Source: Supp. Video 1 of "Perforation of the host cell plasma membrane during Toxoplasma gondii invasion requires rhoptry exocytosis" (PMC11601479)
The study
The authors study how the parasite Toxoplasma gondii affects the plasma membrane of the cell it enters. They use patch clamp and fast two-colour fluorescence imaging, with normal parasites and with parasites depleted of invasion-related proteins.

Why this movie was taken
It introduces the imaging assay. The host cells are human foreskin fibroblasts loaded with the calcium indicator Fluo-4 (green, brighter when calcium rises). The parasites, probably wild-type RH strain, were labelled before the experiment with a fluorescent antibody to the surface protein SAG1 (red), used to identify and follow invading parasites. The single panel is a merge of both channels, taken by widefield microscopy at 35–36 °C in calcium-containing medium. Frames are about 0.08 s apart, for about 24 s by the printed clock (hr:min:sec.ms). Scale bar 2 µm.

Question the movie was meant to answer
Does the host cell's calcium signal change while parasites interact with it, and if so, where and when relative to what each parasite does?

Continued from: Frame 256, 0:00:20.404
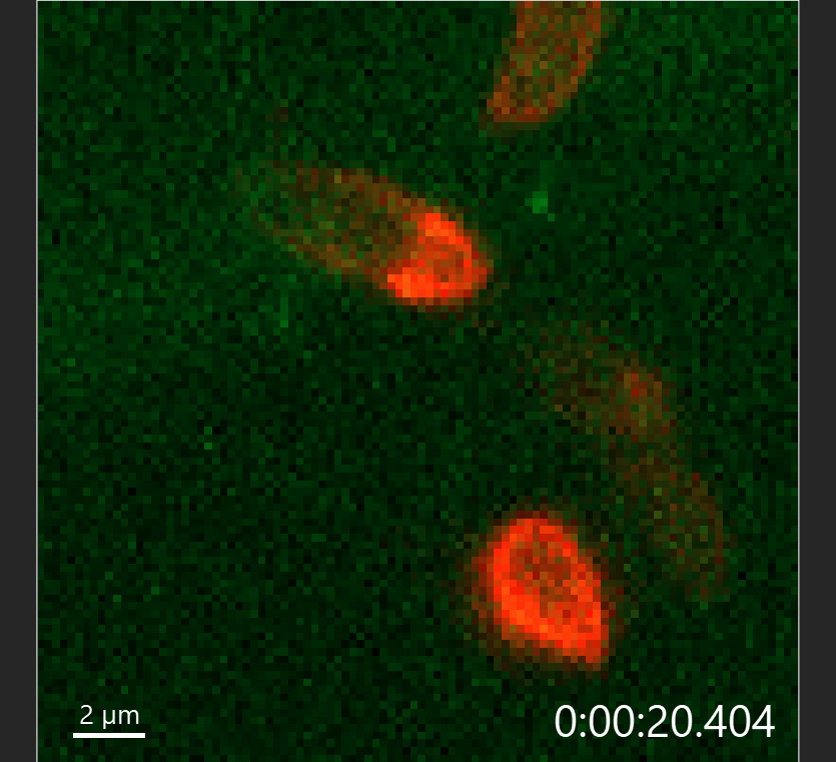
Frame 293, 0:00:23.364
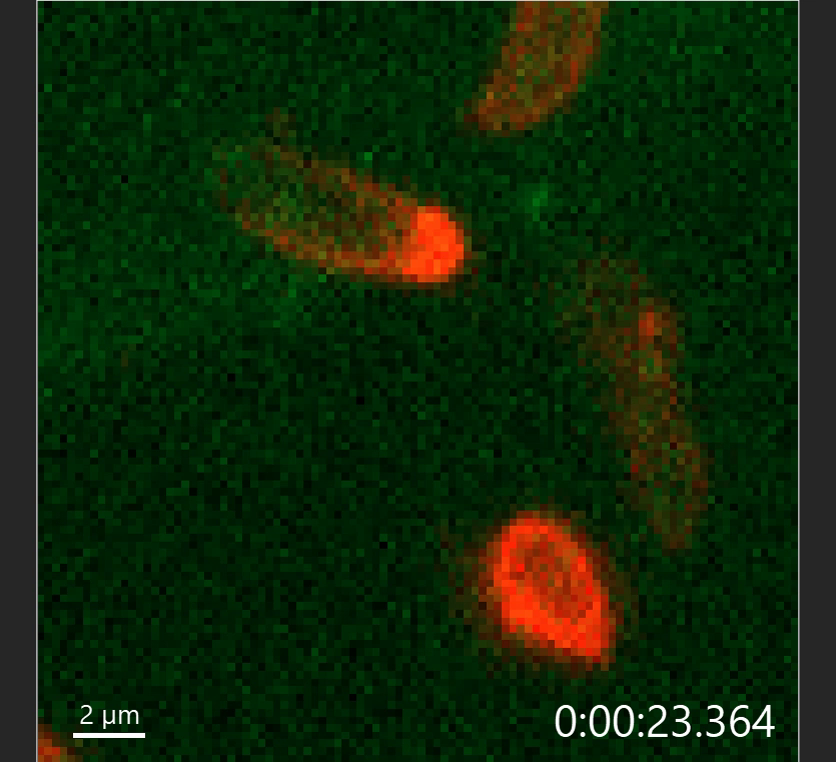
The elongated tachyzoite continues into the fibroblast but has not finished, with roughly three-quarters of its length now past the presumed moving junction. Its rear advances about 0.9 µm in 3 s while the SAG1 boundary shifts only about 0.2–0.3 µm, and the SAG1-rich stump shortens from 2.1 to about 1.6 µm. The front moves about 1 µm deeper. Entry has slowed again, to roughly 0.3 µm/s. The remaining coat now forms a nearly solid cap, as expected if antibody-bound SAG1 is being swept into a shrinking external area; the rim ahead still keeps some label. Closure behind the parasite is not visible.

Fluo-4 remains low, so calcium rose once, several seconds before visible entry, and not detectably during it. This supports an early, transient breach followed by a tight seal. The movie alone does not prove the calcium source, although in other work it is calcium from outside (PMC12549902).

After about 21.4 s, the faint parasite shifts nearly 2 µm, both ends and its SAG1 patch moving together. This suggests gliding, but beyond the loaded cell, where no host response would show. From about 22.7 s another labelled parasite appears at the edge of the field, well away from the fibroblast.

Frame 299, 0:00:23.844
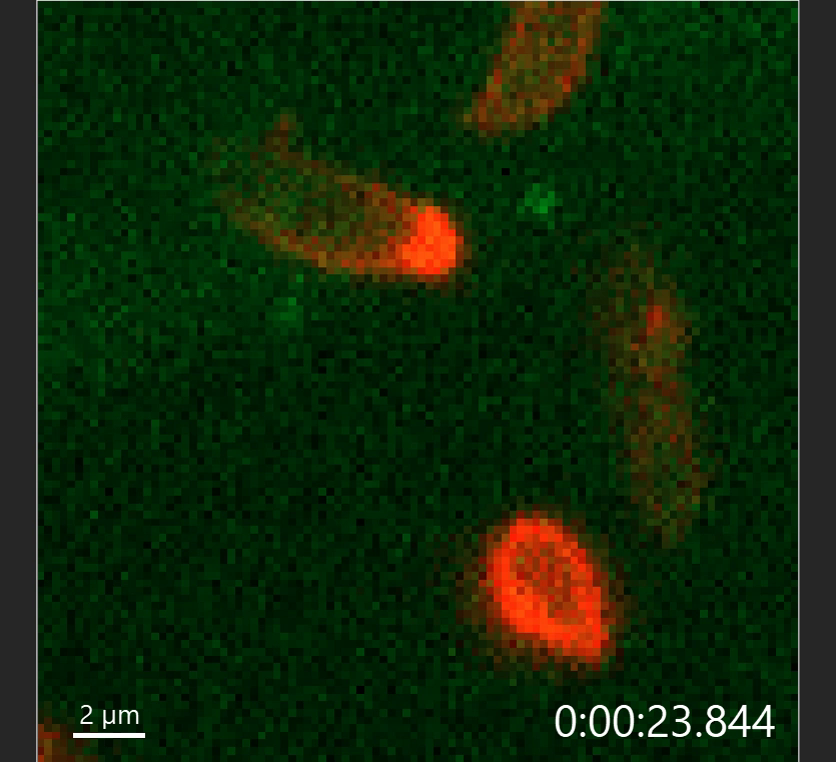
The elongated tachyzoite is still caught partway into the fibroblast as the recording ends. Its rear moves only about 0.1 µm in 0.48 s, and the SAG1-rich stump stays about 1.6 µm long. That is less than its recent 0.3 µm/s would predict, but the interval is too short to tell a stall from continued slowing. Some coat remains outside the presumed moving junction, so neither completion of entry nor pinching-off of the vacuole is shown.

Host Fluo-4 remains low. The isolated speck and a weaker spot on the cell's margin beside the entering body only flicker; both were there before any parasite reached this edge, so neither marks a leak. Across the recording, calcium therefore rose once, at the hooked front and several seconds before visible entry. This favours a brief early breach that resealed, in line with the calcium influx reported in other work (PMC12549902), though this movie by itself does not exclude release from stores.

The faint parasite straightens as its end nearer the SAG1 patch swings about 0.7 µm, while the patch barely moves; this is flexing or tilting rather than continued gliding, and it happens outside the loaded cell.

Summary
An elongated *Toxoplasma* tachyzoite glides up to a fibroblast from outside it, apparently triggers one host calcium transient, holds its front nearly in place, then begins to enter. From 0 to about 4 s it glides at about 1.5 µm/s along a curved path, consistent with its actomyosin motor moving adhesins rearward. It slows and hooks its front as it meets the edge of the Fluo-4-loaded cell. Fluo-4 jumps between 6.00 and 6.16 s, with the front about 1 µm inside that edge, is greatest near 6.3 s, falls to about a third of its rise by 8.8 s and is near baseline by about 12 s. This is probably calcium entering through a brief apical breach, which other work links to rhoptry exocytosis (PMC12549902). A compact spot at the front peaks near 7.9 s and is nearly gone by 11.8 s.

From about 12.3 s the front loses SAG1 label. By 14.1 s two SAG1 accumulations near the cell's edge mark a probable moving junction, and they stay nearly fixed while the body passes between them. Entry slows from roughly 0.6 to 0.3 µm/s. At 23.8 s about three-quarters of the body is past this boundary, but entry is incomplete. The other parasites glide, flex or stay put, without visible entry.

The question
Partly answered. Yes, host calcium changes: it rises once, at the hooked front of the parasite that later enters (6.00–6.16 s), about two seconds after that front reaches the fibroblast. It precedes the first loss of frontal SAG1 by about six seconds. No second surge accompanies visible entry (14.1, 17.4 and 23.8 s). The upper parasite, the only other one over the loaded cell, moves without a response of its own; the bright and faint parasites lie beyond the cell's edge and cannot test this.

The order and location are clear, but the cause is not. One event cannot separate influx from store release, although patch-clamp and calcium work supports influx, with each invasion preceded by a conductance transient (PMC12549902). Rhoptry discharge is not labelled, and small leaks could go undetected. Early silence reflects gliding outside the fibroblast, so it says little about whether this parasite's gliding contact is harmless. In another movie from the study, a parasite depleted of NdP1 raises calcium across the host cell without invading, so a rise alone does not guarantee entry.

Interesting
1. The apical Fluo-4 spot grows as the cytosolic signal falls, peaks about 1.6 s after it and lasts about five seconds. It lies about 0.7 µm inside the tip's SAG1 outline, and in another movie from the study a similar dot advances with the apex during entry. It could be dye inside the parasite, a membrane pocket or confined host cytoplasm. The spot is certain, its compartment is not. Confocal imaging with a calcium-insensitive host dye and a host membrane marker would help.

2. The front advances only about 0.7 µm in the six seconds between the calcium rise and SAG1 loss. This may be the time needed to build a junction, or entry hidden by incomplete stripping. The pause is fairly secure, its meaning is a guess. Fluorescent RON2 or RON4 imaged with Fluo-4, over many invasions, would test it.

3. SAG1 label concentrates into a solid rear cap, yet a faint rim persists on the entering part. The junction may be a leaky sieve, or the antibody may cross-link SAG1 and itself slow entry. Sweeping is likely, slowing by antibody is speculative. Monovalent Fab fragments and tagged SAG1 would separate these.

